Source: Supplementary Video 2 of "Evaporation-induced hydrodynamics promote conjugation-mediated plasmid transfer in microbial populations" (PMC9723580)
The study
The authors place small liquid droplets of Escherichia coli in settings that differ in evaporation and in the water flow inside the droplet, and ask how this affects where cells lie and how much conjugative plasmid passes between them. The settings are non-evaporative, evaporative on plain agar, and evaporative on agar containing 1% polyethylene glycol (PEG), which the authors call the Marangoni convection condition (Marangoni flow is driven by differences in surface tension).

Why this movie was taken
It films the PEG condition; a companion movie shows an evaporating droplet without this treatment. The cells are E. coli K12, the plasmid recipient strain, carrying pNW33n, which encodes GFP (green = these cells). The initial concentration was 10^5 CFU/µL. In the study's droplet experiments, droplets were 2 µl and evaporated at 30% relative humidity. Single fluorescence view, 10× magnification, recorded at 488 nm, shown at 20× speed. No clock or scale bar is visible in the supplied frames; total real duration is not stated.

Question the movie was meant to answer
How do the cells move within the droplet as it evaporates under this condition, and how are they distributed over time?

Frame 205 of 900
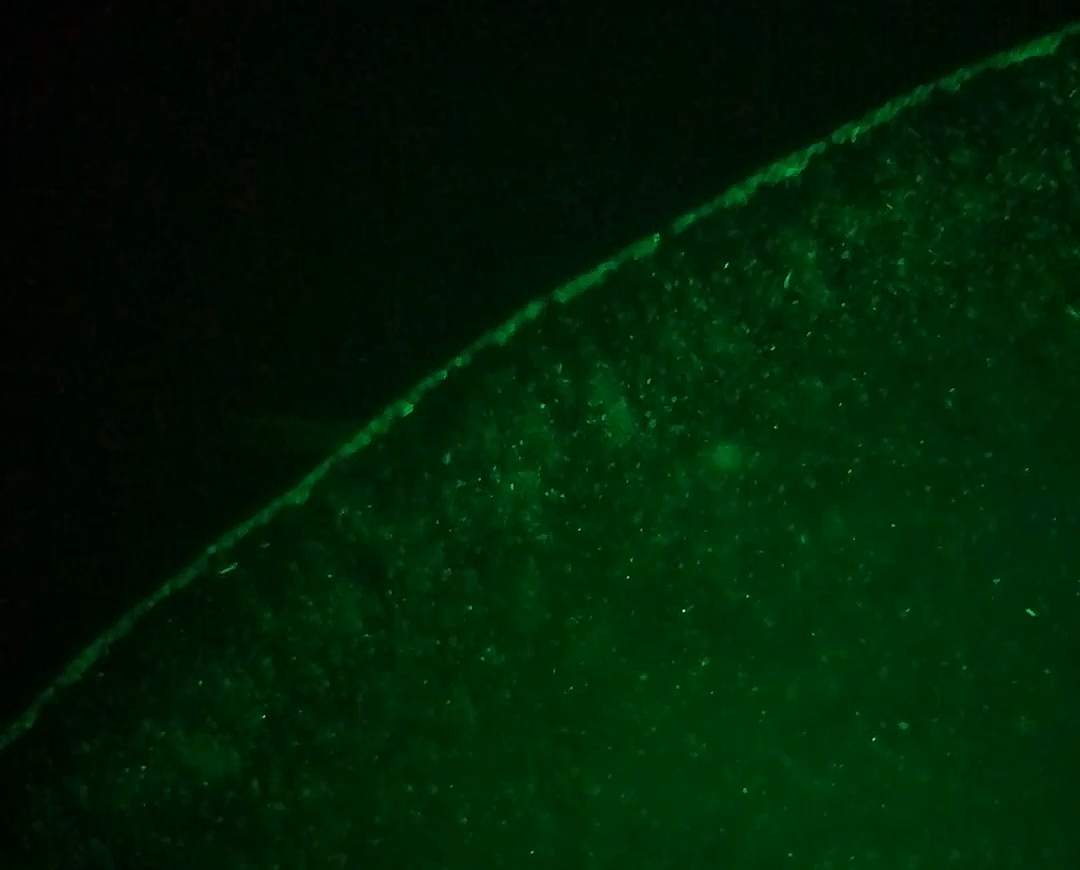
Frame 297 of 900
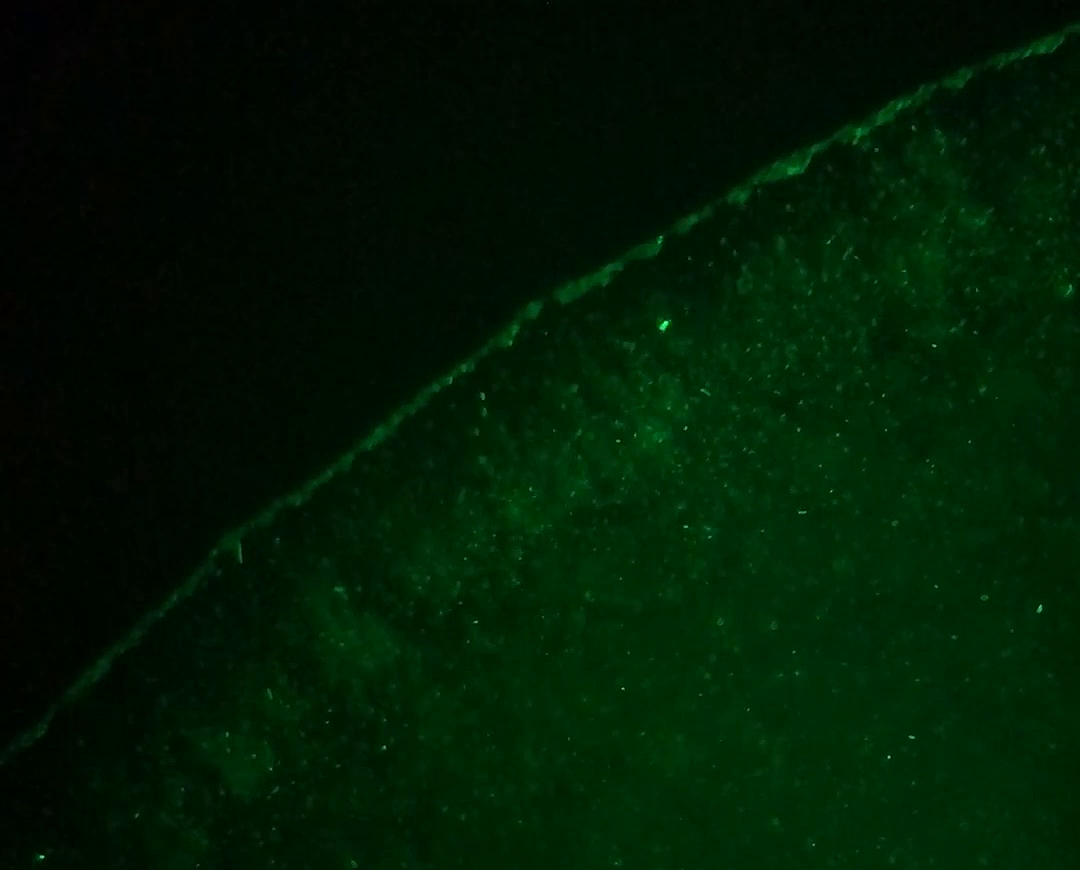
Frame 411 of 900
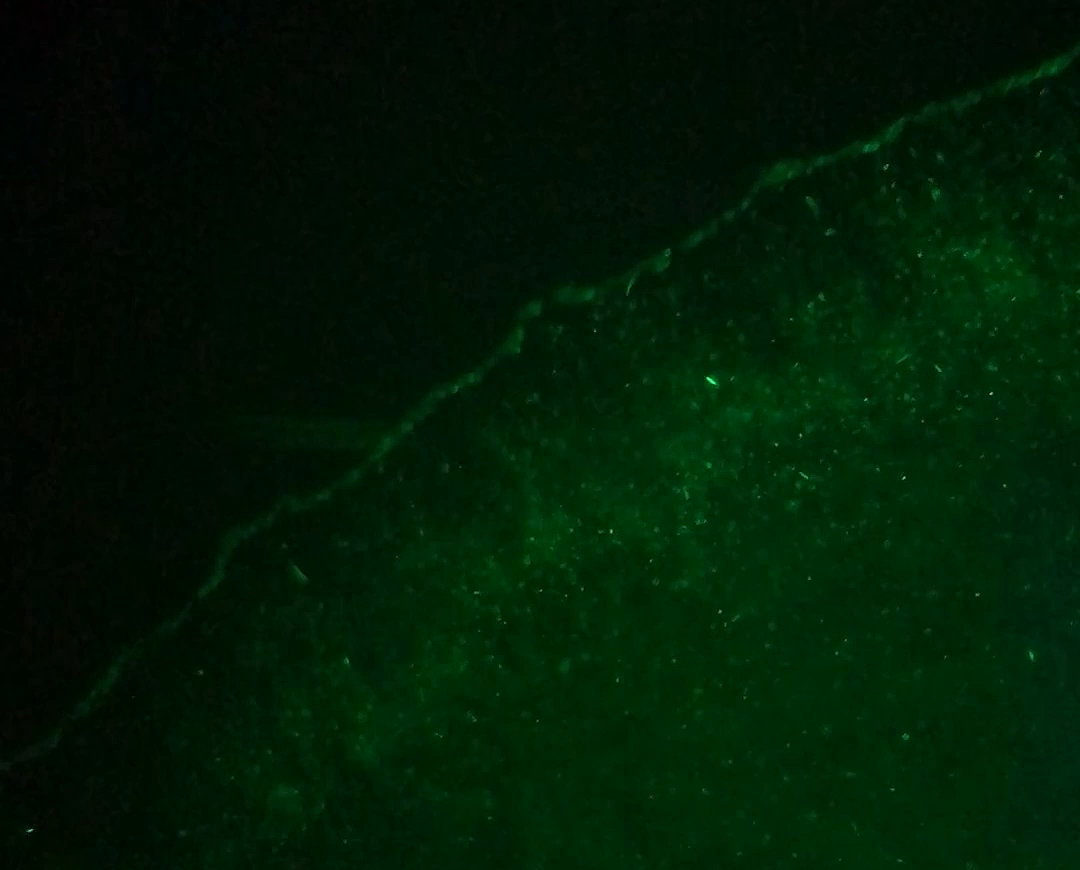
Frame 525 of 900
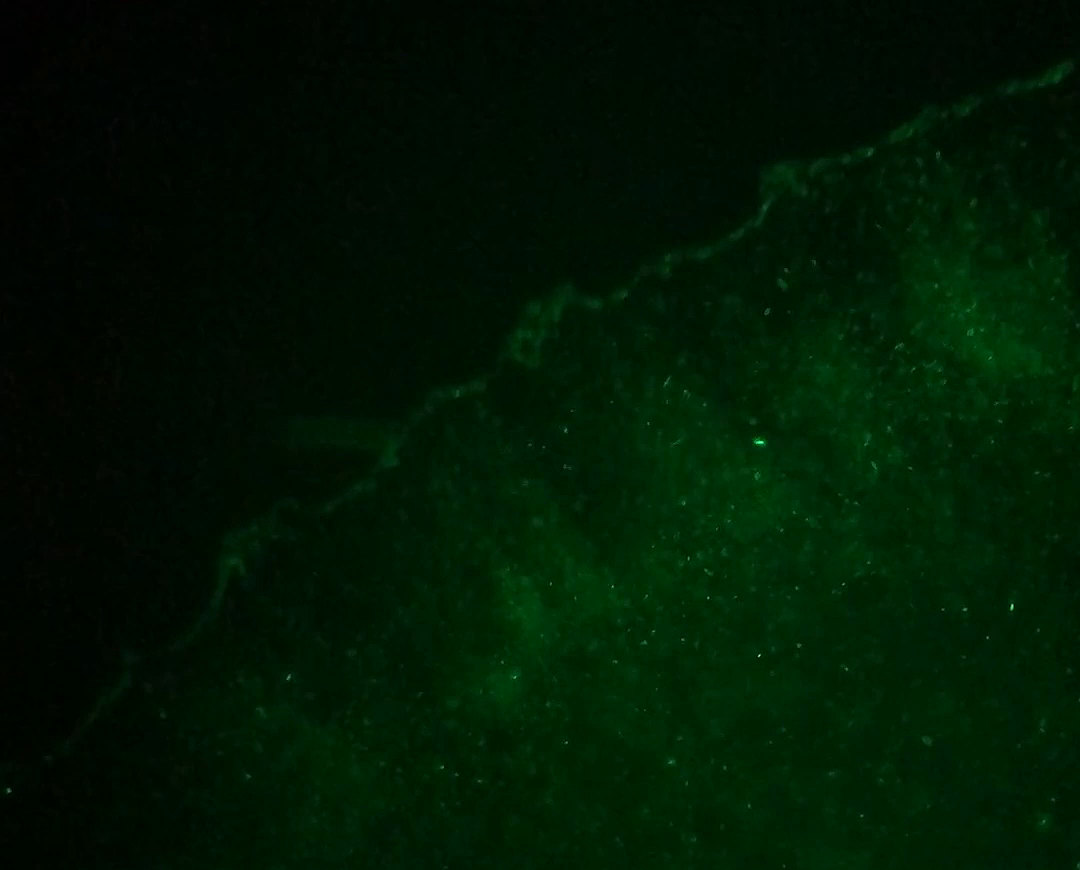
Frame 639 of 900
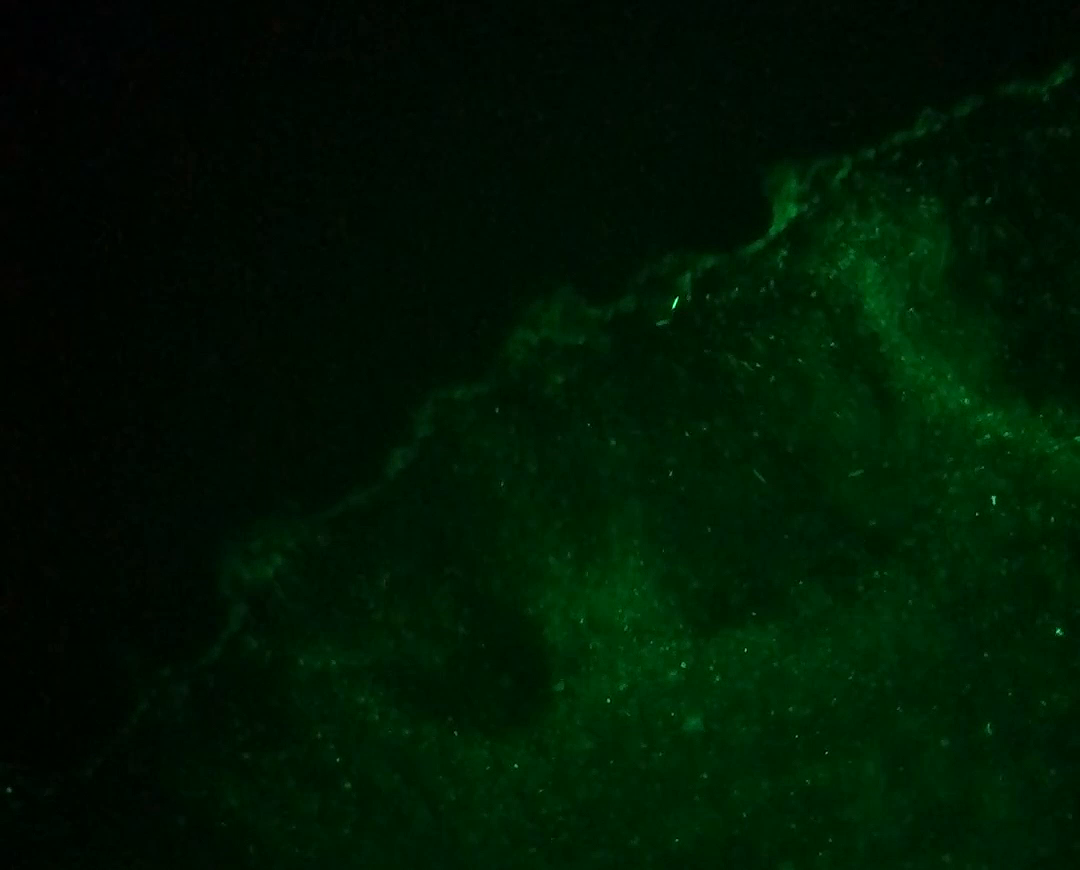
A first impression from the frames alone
The near-edge roll breaks up along the edge and coarsens: fine radial streaks become lobes, then a few dense walls around cleared pockets. Frames: faint radial streaks and hazy plumes appear behind the rim by about frames 129-205. They become fewer, larger lobes by 488-525, a ridge with pockets by 616-668, and two main crowded walls around large emptied pockets by 873-899. Walls brighten while the pockets beside them empty, so cells are being redistributed. Established: solutal Marangoni flows can become unstable along a contact line, and small near-edge flows merging into larger ones is reported in other droplets (PMC6494804). Inference: a population treated as 'returned from the rim' is actually concentrated into local high-density walls. Mean mixing and local encounter rate can therefore rise together, which an averaged ring-versus-no-ring description would miss.

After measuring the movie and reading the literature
Drying droplet gathers bacteria into few dense walls
In the one filmed droplet treated to prevent a coffee-ring, bacteria behind the edge did not spread evenly: fine radial streaks gave way to a few drifting crowded walls beside emptied pockets, a pattern related to one seen with inert particles in other drying droplets.

Evaporating droplets usually carry cells to the rim. Here PEG is meant to drive a return flow, and the paper calls the outcome more uniform. In the one PEG movie available, the region behind the edge is not uniform.

Two limits come first. The cause is untested: no beads, killed cells, graded PEG, depth imaging or replicate movie. And the route I first favoured, lobes merging in pairs, did not pass its test. A tracker that recovered 59 of 72 planted merges called 0-9 of 20-35 lobe endings merges in the PEG movie, against 1-5 of 15-29 in the coffee-ring control. Most lobes fade, and many new ones start after frame 300.

What is seen is solid for this droplet. A belt of recipient cells forms behind a thin rim and retreats inward. It shows fine radial streaks, then lobes, then a few walls around cleared pockets. Following the belt, lobe count falls from 5-8 to 2-3, correlation length about doubles and contrast about triples, with the same direction in 12 of 12 settings; the coffee-ring movie does not show this. The streak stage is the weakest, and bright walls may hide weak lobes. From frame 669 the right wall rises from 37 to 79 grey levels while the middle pocket falls from 49 to 28.5, with outside and whole-frame signal nearly flat: cells are being redistributed. Walls drift along the edge, and one tip folds and reconnects.

The best explanation, inferred, is passive transport by a near-edge Marangoni roll that loses symmetry. The rim also stays pinned at three points while receding between them. Rim and belt shapes agree at some frames and oppose at others, so pinning may contribute but is not shown to set the pattern.

The source paper pictures the end state without describing it: Supp. Fig. S1B has lobes and swirls and Fig. 1D is patchy, while Fig. 2F draws evenly spaced cells. Streaks and walls are not mentioned in the text or supplement I read.

The nearest known work shows streaks, jets and pairing in nanoparticle droplets; PEG vortices and particle belts are also known. This is a new bacterial case of a known kind, differing in that pairing is not shown.

That walls raise encounter rate is speculative: only recipients are present, and PEG transfer is well below coffee-ring transfer. The useful point is a caution: 'no ring' need not mean 'uniform'.

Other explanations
1. Uneven pinning of the rim sets the lobes (about 12% as main cause; likely contributor). For: from about frame 371 the rim stays at three points (arc about 280, 680, 950) and recedes between them; belt and rim shape agree significantly at frames 251, 331 and 571 (r 0.49, 0.39, 0.49) and oppose at 831 (-0.53). Against: no significant relation at 8 of the 12 frames tested, the sign flips, and walls drift about 300 px, past fixed pins.
2. Heat-driven rather than PEG-driven Marangoni instability (about 25% as main driver). For: PMC6494804 attributes a similar sequence to heat. Against: the evaporating control lacks it.
3. Active swimming or bioconvection (about 5%). Untested here. The authors report no flagellar motility in untreated evaporating droplets, which does not cover the PEG case.
4. Gel film or skin buckling at the rim (about 10% as cause of pockets). For: the late rim is a folded, nearly still film. Against: streaks and lobes come first.
5. Focus, thickness or display artefact (about 3%). Against: walls brighten while pockets darken with flat total and outside signal, and single cells are visibly crowded. Local thinning could change the size of the contrast.

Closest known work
PMC6494804 (opened): nearest. Radial streaks behind the contact line become jets that pair and merge, wavelength 127 to 720 um, phenomena seen in all 47 droplets. Same: streaks, then larger structures with growing spacing. Differs: nanoparticles, heat as stated cause, and demonstrated pairing, which my test did not show here.
PMC5428518 (opened): PEG droplets with a Marangoni vortex opposing the coffee ring, pinning and depinning; near-uniform or multi-ring deposits in the passages read, no coarsening along the edge.
PMC9536018 (opened): particle ring tied to a Marangoni vortex; axisymmetric.
PMC9723546 (opened): plasmid transfer in surface microdroplets; slow evaporation, no flow pattern in the passages read.
PMC11858762, PMC8347912, PMC8618690: abstracts only.
Searches for bacterial collective motion at a drying contact line and for biosurfactant reversal found no matching open paper; not proof of absence.
Left as new: the time course for bacteria in one PEG droplet, and that its lobes were mostly seen to fade rather than pair.

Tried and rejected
Pairwise merging: claimed in my first draft from the kymograph, then tested with planted merges as positive control and withdrawn. The first tracker had no positive control, so its zero merges alone would not count.
Fixed-depth peak counts: no clean fall, because the belt moves inward past the band.
First belt-following run: no trend in correlation length over all frames; it appears from about frame 191.
Quartic detrending: late contrast unstable (SD up to 1.57), so only quadratic contrast is quoted.
Pinning as template: significant at 4 of 12 frames but with changing sign.
Micrometre scale from circle radius: dropped, arc too short.
Early inward surface flow: not isolated by velocity correlation.

